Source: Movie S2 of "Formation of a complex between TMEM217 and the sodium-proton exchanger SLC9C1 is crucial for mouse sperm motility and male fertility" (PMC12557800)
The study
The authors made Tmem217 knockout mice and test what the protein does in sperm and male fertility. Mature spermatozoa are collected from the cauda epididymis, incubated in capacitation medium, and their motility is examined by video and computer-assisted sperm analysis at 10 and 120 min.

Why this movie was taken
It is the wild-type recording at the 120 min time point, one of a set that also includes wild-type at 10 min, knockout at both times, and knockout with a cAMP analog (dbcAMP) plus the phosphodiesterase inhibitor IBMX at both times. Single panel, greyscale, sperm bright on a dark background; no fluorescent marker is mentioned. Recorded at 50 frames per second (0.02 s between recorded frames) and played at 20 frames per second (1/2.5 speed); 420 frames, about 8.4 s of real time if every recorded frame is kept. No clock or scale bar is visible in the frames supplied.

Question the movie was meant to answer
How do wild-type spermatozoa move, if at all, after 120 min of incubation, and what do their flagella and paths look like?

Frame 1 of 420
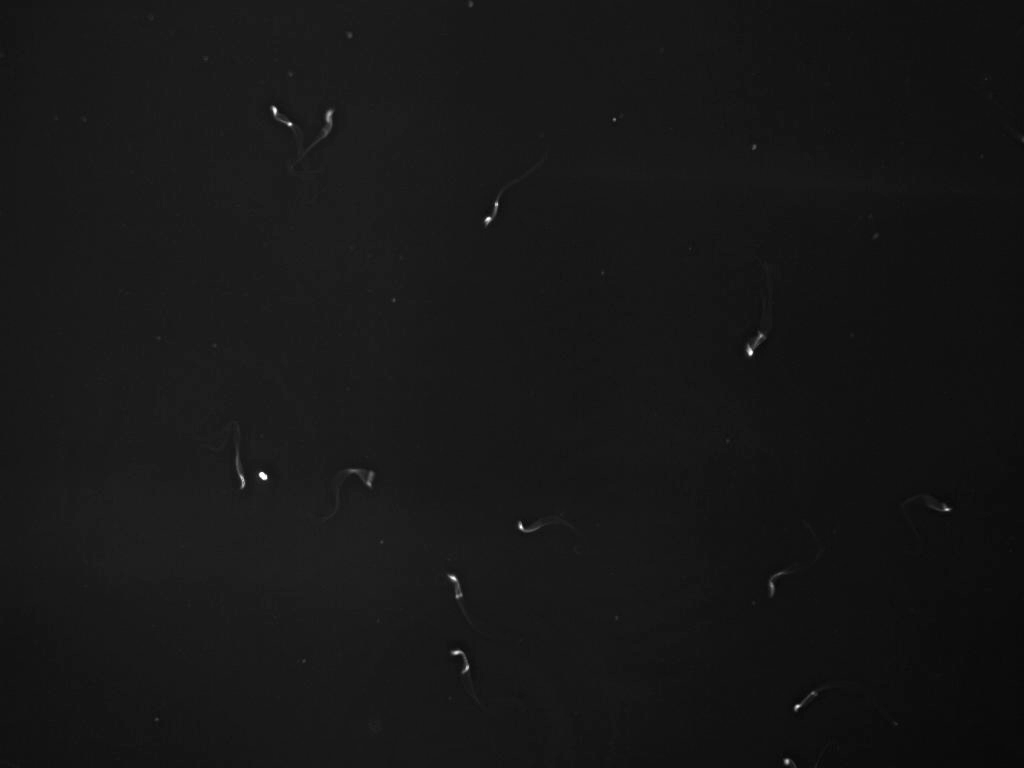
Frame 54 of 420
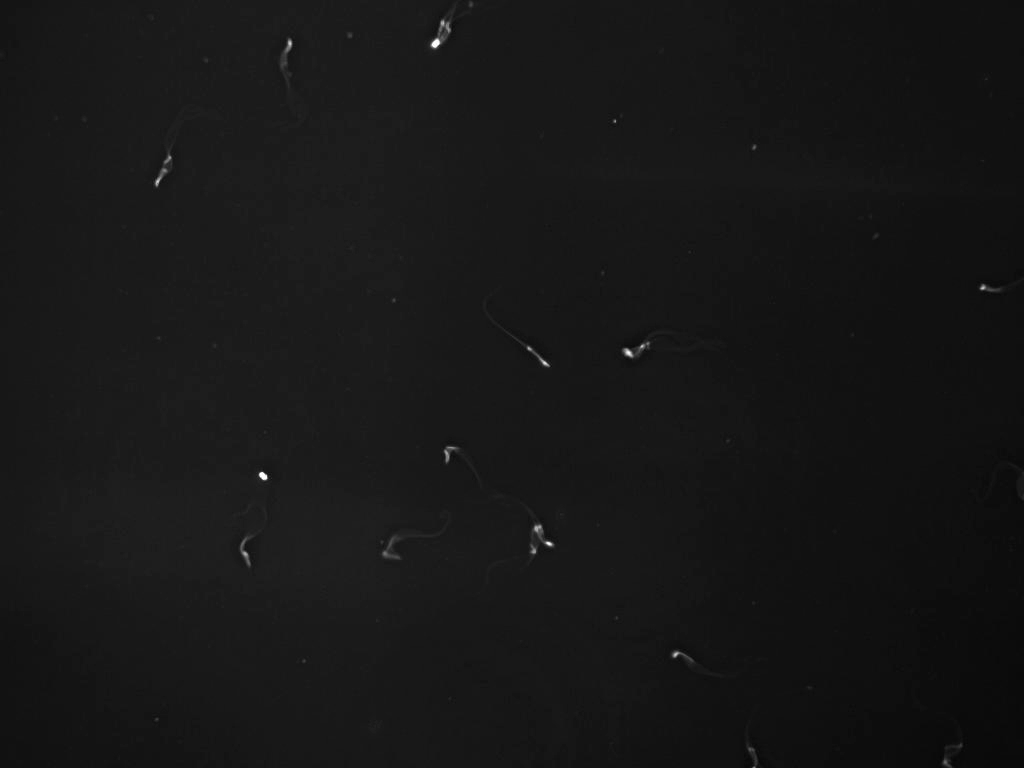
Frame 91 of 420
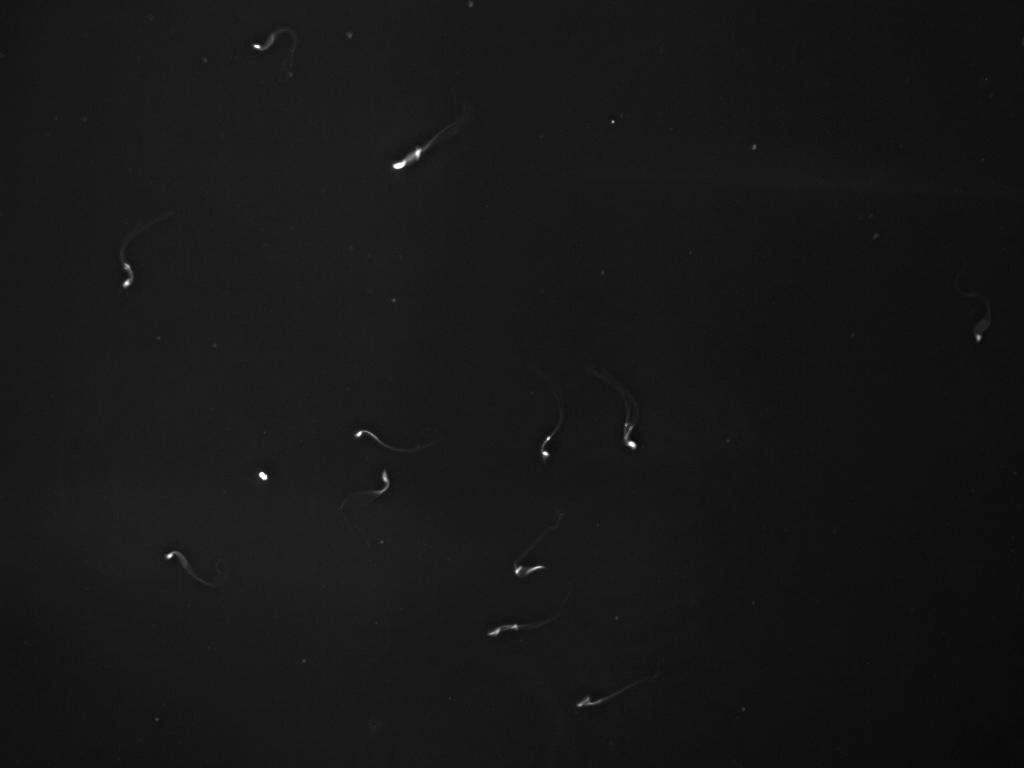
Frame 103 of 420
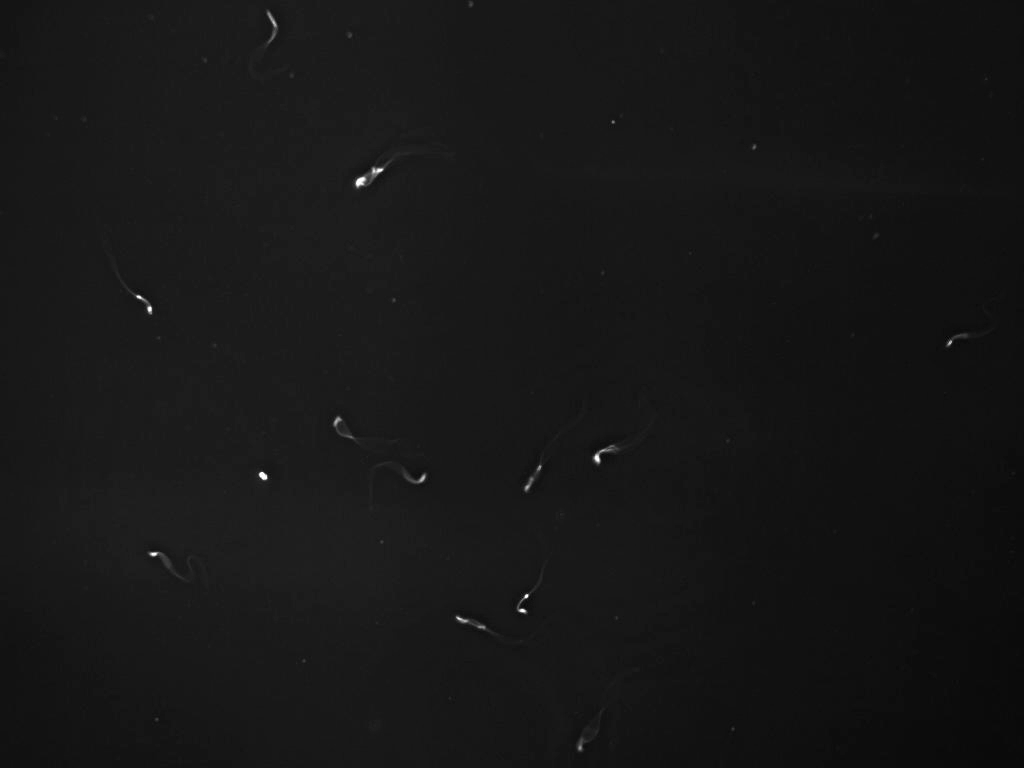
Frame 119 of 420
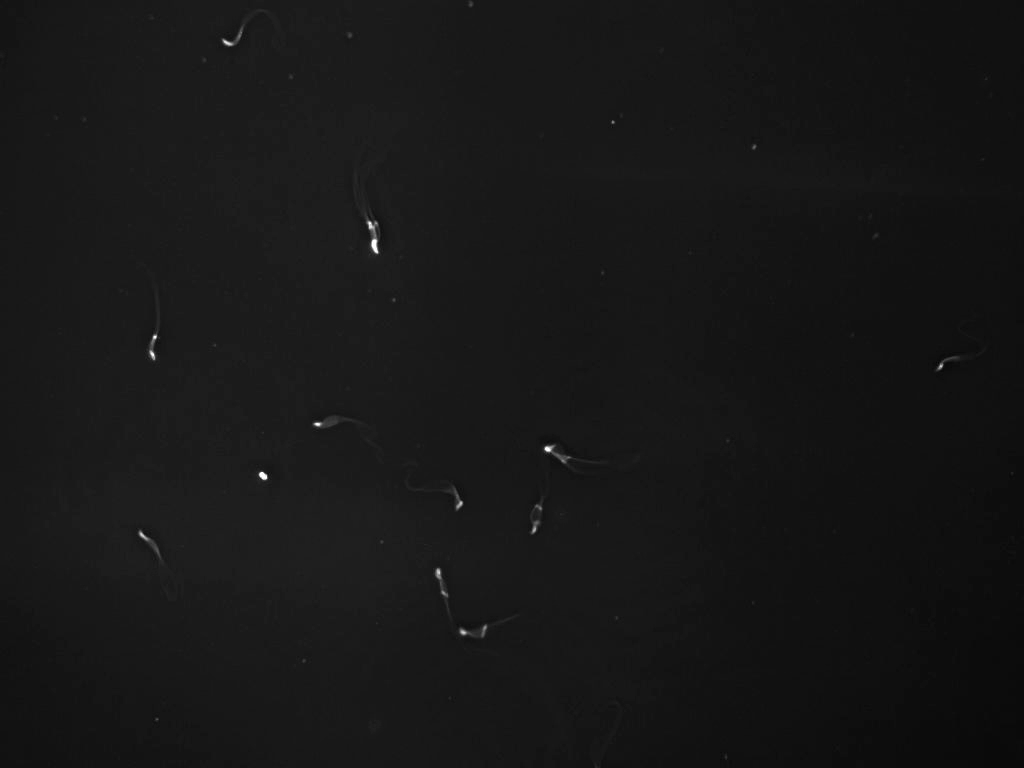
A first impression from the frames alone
Two lasting morphological classes: cells with a bright knob and hinge behind the head, and smooth cells that make the deepest curves. SEEN: Several sperm repeatedly show two bright points, the head and a second knob about a fifth of the visible body length behind it (e.g. frames 54, 96, 144, 155, 180, 200, 274, 288, 348). The sharp 'neck hook' often kinks at this second point (frames 180, 192, 200, 226, 276). Other sperm mostly lack the knob, look fainter, and bend in smooth S or U curves with wide fans (frames 24, 72, 144, 258, 274, 360-384). The knobbed cells include the smooth-path circlers; the smooth cells include most of the deep, slow benders. ESTABLISHED: In mouse sperm the midpiece ends roughly that far back, cytoplasmic droplets of cauda sperm sit there, and retained droplets are associated with angulation at the midpiece-principal piece junction. INFERENCE: The knob could be a retained droplet or swollen junction acting as a hinge. The two motility styles would then partly reflect maturation or cell-volume differences and not only the capacitation signalling the study tests. The alternative is a beat node where blur is least, or a focus difference between cells.

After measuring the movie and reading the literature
Two sperm types: with and without midpiece knob
Some normal mouse sperm carry a bright knob near the end of the midpiece, most likely leftover cytoplasm (the droplet), and others do not; in this movie the knob-free tracks swim less straight, but the knob is not where swimming cells bend most.

Mouse sperm leave the testis with a small bag of cytoplasm, the droplet, which usually sits where the midpiece meets the principal piece. The first reader saw a bright second point in some wild-type sperm and suggested a droplet acting as a hinge. No marker, DIC image or osmotic test exists for these recordings, so identity and cause stay inferred.

The knob is real. In S2, 15 of 18 long tracks fall into two classes: nine with the knob in 96-100% of frames, six in 9-19%. They are about eight and three separate cells. None of the 15 switches; one of the three intermediate tracks changes, probably through an identity swap. S1 repeats the split less cleanly: 33 of 60 tracks are nearly always knobbed, but only two fall below 30%.

The knob sits about 27 px from the head tip in S2 and 29 px in S1, just inside the midpiece end of a knob-free still cell. It shifts by 4 px in bent S2 frames, perhaps a path-length effect, and by almost nothing in S1. Still knockout sperm come with and without a second point, so beating does not create it. Many knockout two-point cells are probably the hairpins the paper reports, so they cannot be counted as droplets.

The paper's own Fig. 3E shows unlabelled bodies on wild-type flagella about 22 um behind the head. The literature gives this place and a similar proportion, 60-70% with droplets (PMC3796460). The classes are therefore ordinary biology.

The hinge is doubtful. S2 knob cells bend most at 10-14 px and little at the knob. Against this, S1 knob tracks bend slightly more around it (7.1 v 5.3 deg), and some still knockout cells are angled there. Deeper bending by smooth cells is absent in S2 (p=0.86) but present in S1 (p=0.003).

Paths differ: averaged over curvilinear velocity is 0.65 in knob and 0.43 in smooth S2 tracks, without overlap, and 0.76 against 0.63 in S1; a front centroid agrees. Averaged velocity alone does not differ clearly in either movie, and boar data point the other way. Smooth heads are slightly dimmer, leaving a small role for focus.

I conclude: droplet-bearing and droplet-free sperm, about 85%; association with straighter paths, about 60%; cause untested.

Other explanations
1) Beat node/least blur, about 4% as the whole cause: predicts absence in still cells, which fails; the 28 v 24 px shift in S2 is its best support. 
2) Focus, about 5%: smooth heads are dimmer in S2 (150 v 184, p=0.018), weakly in S1 (97 v 109, p=0.08); but S2 class lasts up to 380 frames and still knob-free KO cells have bright sharp heads. 
3) Hairpin fold, about 3% for WT swimmers: the paper plots about 10% bent WT at 314 mOsm. The sampled swimmers show head, flexible midpiece, knob and tail in line at 27-29 px. Many KO two-point cells measure 16-22 px and look folded. Two S1 'knob' tracks (0 and 26) are still, C-shaped cells and may not be extended droplet cells. 
4) Swollen bare junction, about 5%: not separable here. 
5) Path difference from head detection or merged cells: reduced by the front centroid, not removed.

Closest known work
Nearest: PMC3796460 (opened, passages): mouse droplets, commonest at the midpiece-principal piece junction; about 60-70% carry them, 30-45% do not; droplet-free sperm have lower mitochondrial activity. Same position and proportion. What is left as new: only the path comparison by droplet status in capacitating mouse sperm, which I did not see in the passages read. 
PMC9759538 (opened, passages): boar single-cell kinematics by droplet status; distal-droplet sperm are under-represented among fast linear cells, opposite in direction to mine. Also describes a droplet in a 180-degree bend. 
Abstract openings only: PMC4554921, PMC10444883, PMC4354980 (rolling and waveform asymmetry shape mouse sperm paths, an independent source of path differences).

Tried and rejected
Beat frequency: 50 fps and rolling give low-power spectra in knob tracks (4.7-24.5 Hz) v 10.8-13.7 Hz in smooth S2 tracks; S1 goes the other way (10.4 v 4.8 Hz, p=0.046); no claim. 'Turn' measure mis-scaled, ignored. Droplet count in KO movies: hairpins mimic droplets. Change of class proportion with time: too few S2 cells. Proximal bend: larger in smooth tracks in S1 (15 v 7 deg, p=0.004), not in S2 (18 v 23, p=0.34), no stable rule. Knob tracks bend more at 120 than 10 min (23 v 7 deg, p=0.001, 8 v 32 tracks), one movie each; not claimed.

